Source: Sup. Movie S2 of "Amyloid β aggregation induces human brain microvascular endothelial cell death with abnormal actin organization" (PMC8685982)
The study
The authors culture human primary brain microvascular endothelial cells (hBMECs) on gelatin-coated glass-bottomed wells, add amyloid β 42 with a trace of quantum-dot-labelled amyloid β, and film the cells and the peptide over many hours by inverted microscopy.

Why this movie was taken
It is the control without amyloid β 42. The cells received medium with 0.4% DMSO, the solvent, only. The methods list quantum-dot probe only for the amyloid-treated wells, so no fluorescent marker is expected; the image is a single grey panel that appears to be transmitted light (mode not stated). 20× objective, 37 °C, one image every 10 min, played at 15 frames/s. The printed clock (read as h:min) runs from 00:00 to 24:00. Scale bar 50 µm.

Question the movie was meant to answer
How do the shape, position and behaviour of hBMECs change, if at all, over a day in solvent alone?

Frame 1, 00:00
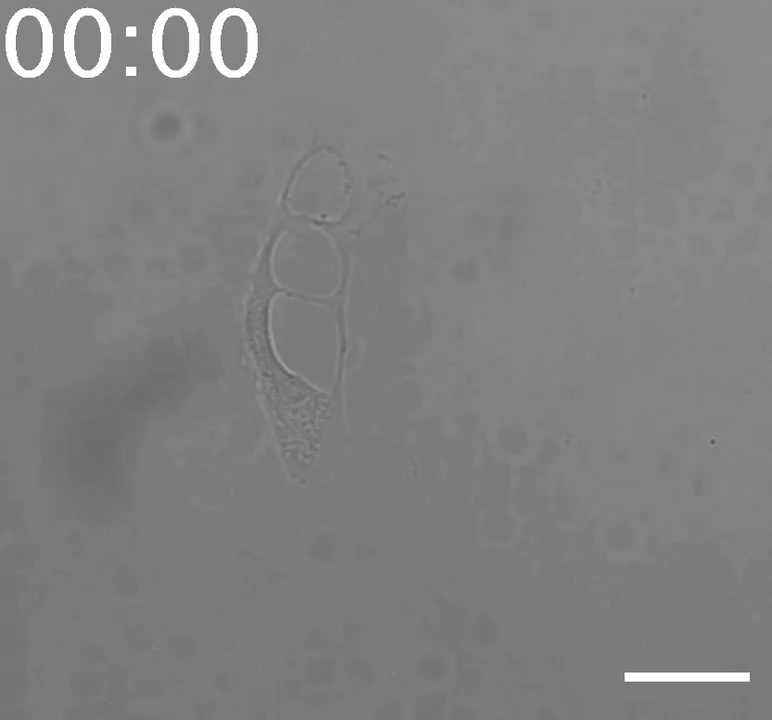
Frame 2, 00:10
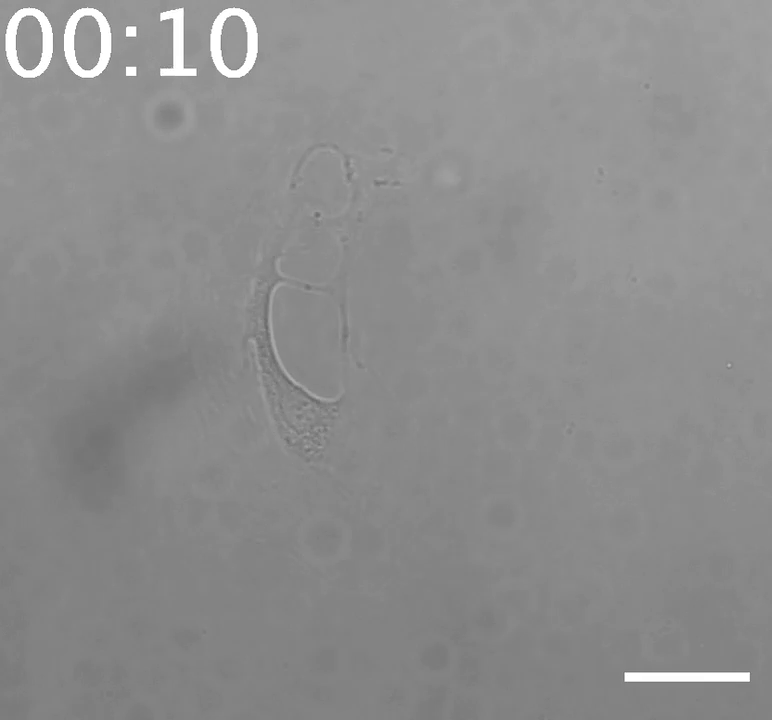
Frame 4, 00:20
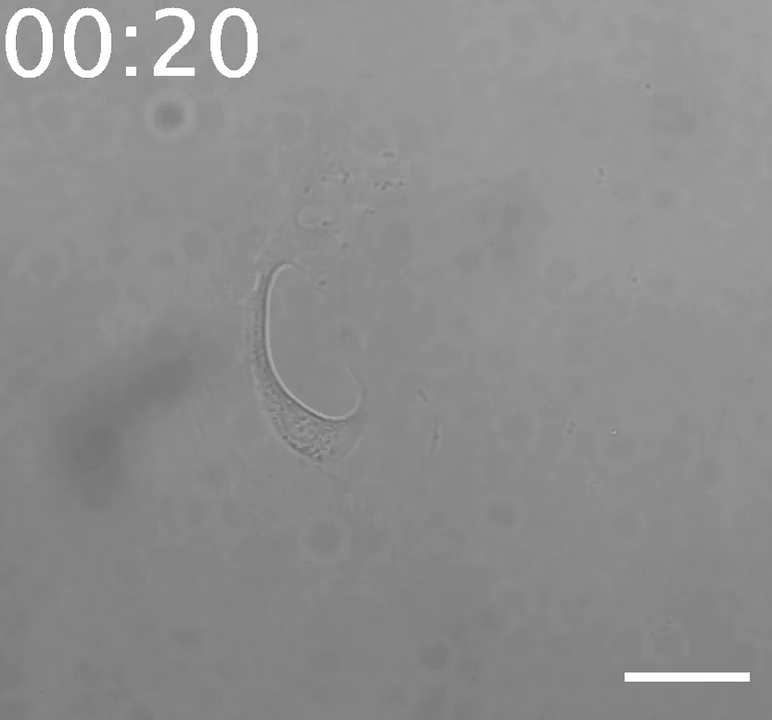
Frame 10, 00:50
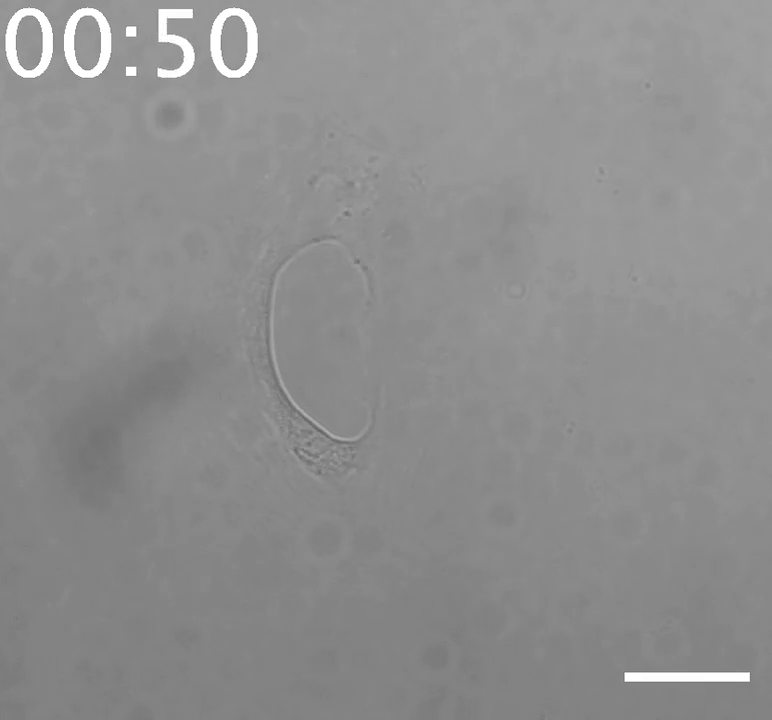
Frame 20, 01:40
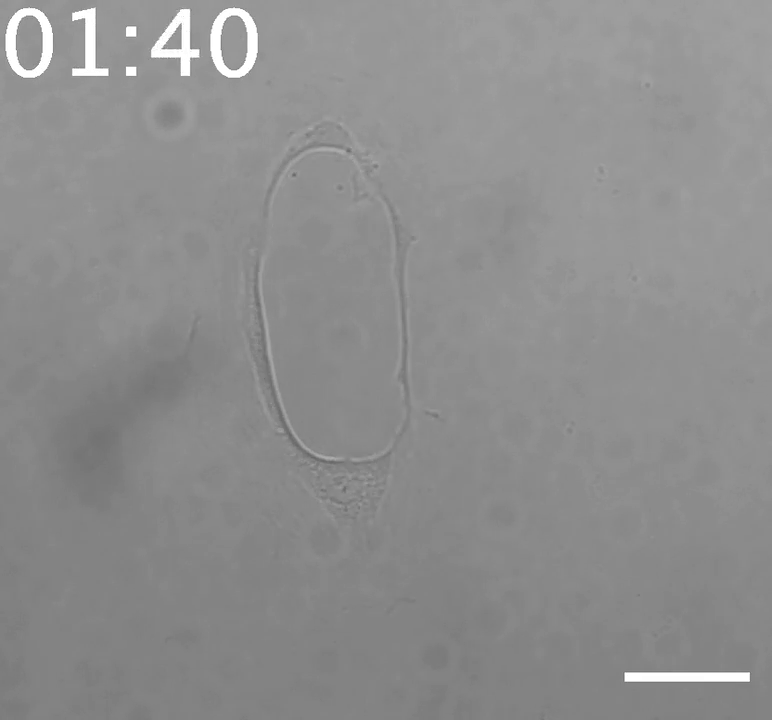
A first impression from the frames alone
One isolated brain endothelial cell repeatedly opens and closes giant windows, at one point becoming a thin ring. Seen: smooth-edged openings form, enlarge and disappear many times in solvent alone. The largest reaches about 145 by 67 µm at 02:10 and turns the whole cell into a ring. The cell stays attached and active afterwards. Known: transcellular tunnels in endothelium are usually described in toxin-treated cells with weakened RhoA signalling and are much smaller. Inference: this cell may have a spontaneous, reversible form of tunnel widening or dewetting from substrate. Giant vacuoles remain possible for some compartments. The background does not mention this behaviour, and it bears on what counts as amyloid-induced shape change.

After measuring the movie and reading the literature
Untreated brain vessel cell opens giant passing holes
One human brain endothelial cell given only solvent repeatedly opened smooth clear windows in its body, up to about 140 by 68 micrometres, and lost them again; at least two other cells, in two of the paper's four amyloid movies, showed such windows in the first hours, but whether they are true holes was not proved.

The windows are real; that they are holes is likely but not proved. The test that would settle it, a membrane section with excluded dye, cannot be done here. The substitute, asking whether the interior is as still as glass, is weak: 2 of 18 large-window discs exceeded the glass range, against 12 of 27 and 7 of 18 in nearby faint lamella, and only 8 of 33 in one late lamella region. In small windows it did not support openness.

What is seen is one solvent-only cell that opens, widens, divides and loses smooth-edged windows for about 21 hours. The largest grows from about 1,870 µm² at 00:30 to 7,320 µm² (140 by 68 µm) at 02:10, then shrinks to 2,390 µm² by 05:20 while lamella creeps in and new windows appear. About eight are open at frame 47, several near the nucleus. Two measured small windows widened to 631 and 1,041 µm² within 30-40 minutes. Bridges snap and some windows open into bays, the best sign that those windows were open to the medium. The cell ends well spread with none. At 02:10 the thick body is a ring, but faint lamella lies outside it.

Windows occur in 2 of 4 other movies: a ring cell in S3 at time zero and a reopening window in S5. In sampled frames S1 and S4 gave only arcs. All cells had a medium change; the control had DMSO and the treated cells received Aβ in DMSO. There is no solvent-free control, and CO2 during imaging is not stated. So cause is untested.

The nearest opened work is on toxin-induced endothelial tunnels of 10-20 µm, closed by lamellipodia-like extensions in an earlier study. New here are size, duration and lack of toxin, in one control cell. Mean growth of 0.3-0.9 µm²/s is near their initial 1.1 µm²/s. Dewetting is plausible, not shown; retraction is a close rival, and two loops closed by arms meeting around bare glass.

The paper says only that control cells move actively. No figure shows this movie; Figs. 2A and 4A print a ring cell and actin-lined openings without comment, and Figs. 1 and S1 show no closed window. Strand rupture, which the paper links to amyloid anchoring, also occurs in this one control cell. I rate it a new case of a known kind.

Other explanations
(a) Vacuoles or very thin roofs: about 20% for large windows, 40% for small ones. For: smooth round rims, perinuclear starts, elevated small-window activity, limited sensitivity of the stillness test. Against: opening to bays, ingrowing lamella, large size.
(b) Encirclement: arms meet around bare glass. Seen for 2 loops (frames 173-179, 239-247). It does not explain the two small windows with growth curves. The origin of the three windows present at 00:00 is unknown.
(c) Ordinary retraction and tearing of lamella between anchored points: about 30% as main driver, not separable from dewetting here; strand snapping fits.
(d) Culture stress from medium change, 0.4% DMSO, or imaging with only a 37 °C chamber named and CO2 not stated. It could be the trigger; windows are absent after about 21 h in this one cell. Windows at 00:00 and a well-spread final cell speak against cumulative damage. Untested.
(e) Image artefact or focus: below 3%; sharp rims move with the cell and drift is small.

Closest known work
Nearest, PMC10959525 (eLife 2024, opened in part): macroapertures in HUVEC after RhoA-inhibiting ExoC3. Same: repeated transient openings, initial speed 1.1 µm²/s in control-siRNA cells. Differs: toxin, 10-20 µm diameter, preferentially peripheral. It also cites force-triggered tunnels without RhoA inhibition (Ng 2017, not opened).
PMC5490010 (Nat Commun 2017, opened in part): tunnels limited to about 10 µm by an actomyosin cable; close by lamellipodia-like extensions.
LEFT AS NEW: no toxin, equivalent diameter about 97 µm, persistence for hours, some perinuclear starts; all from one control cell, with windows (not all these features) in cells of two other movies.
Martinelli 2013 on endothelial micro-wounds is from memory only and was not tested; searches 26 and 30 did not return it. Searches 27, 28, 31, 32, 38, 39 found no report of spontaneous giant openings; weak evidence.

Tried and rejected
Hole-filling segmentation missed faint-rimmed windows and picked up specks, so no total count or hourly rate is claimed. Ray tracking failed for some small windows (frames 113, 160, and the first central frames) and is not used there. Static texture is lower inside windows than on glass (SD 0.62-0.69 against 0.93-1.26); that difference is not explained and was not used. The 'lamella' boxes of a check overlap the body or rim and were replaced by a check. The small-window activity test came out against a clean null. A fixed dark spot near (339,187) seen through the window would also show through a vacuole.

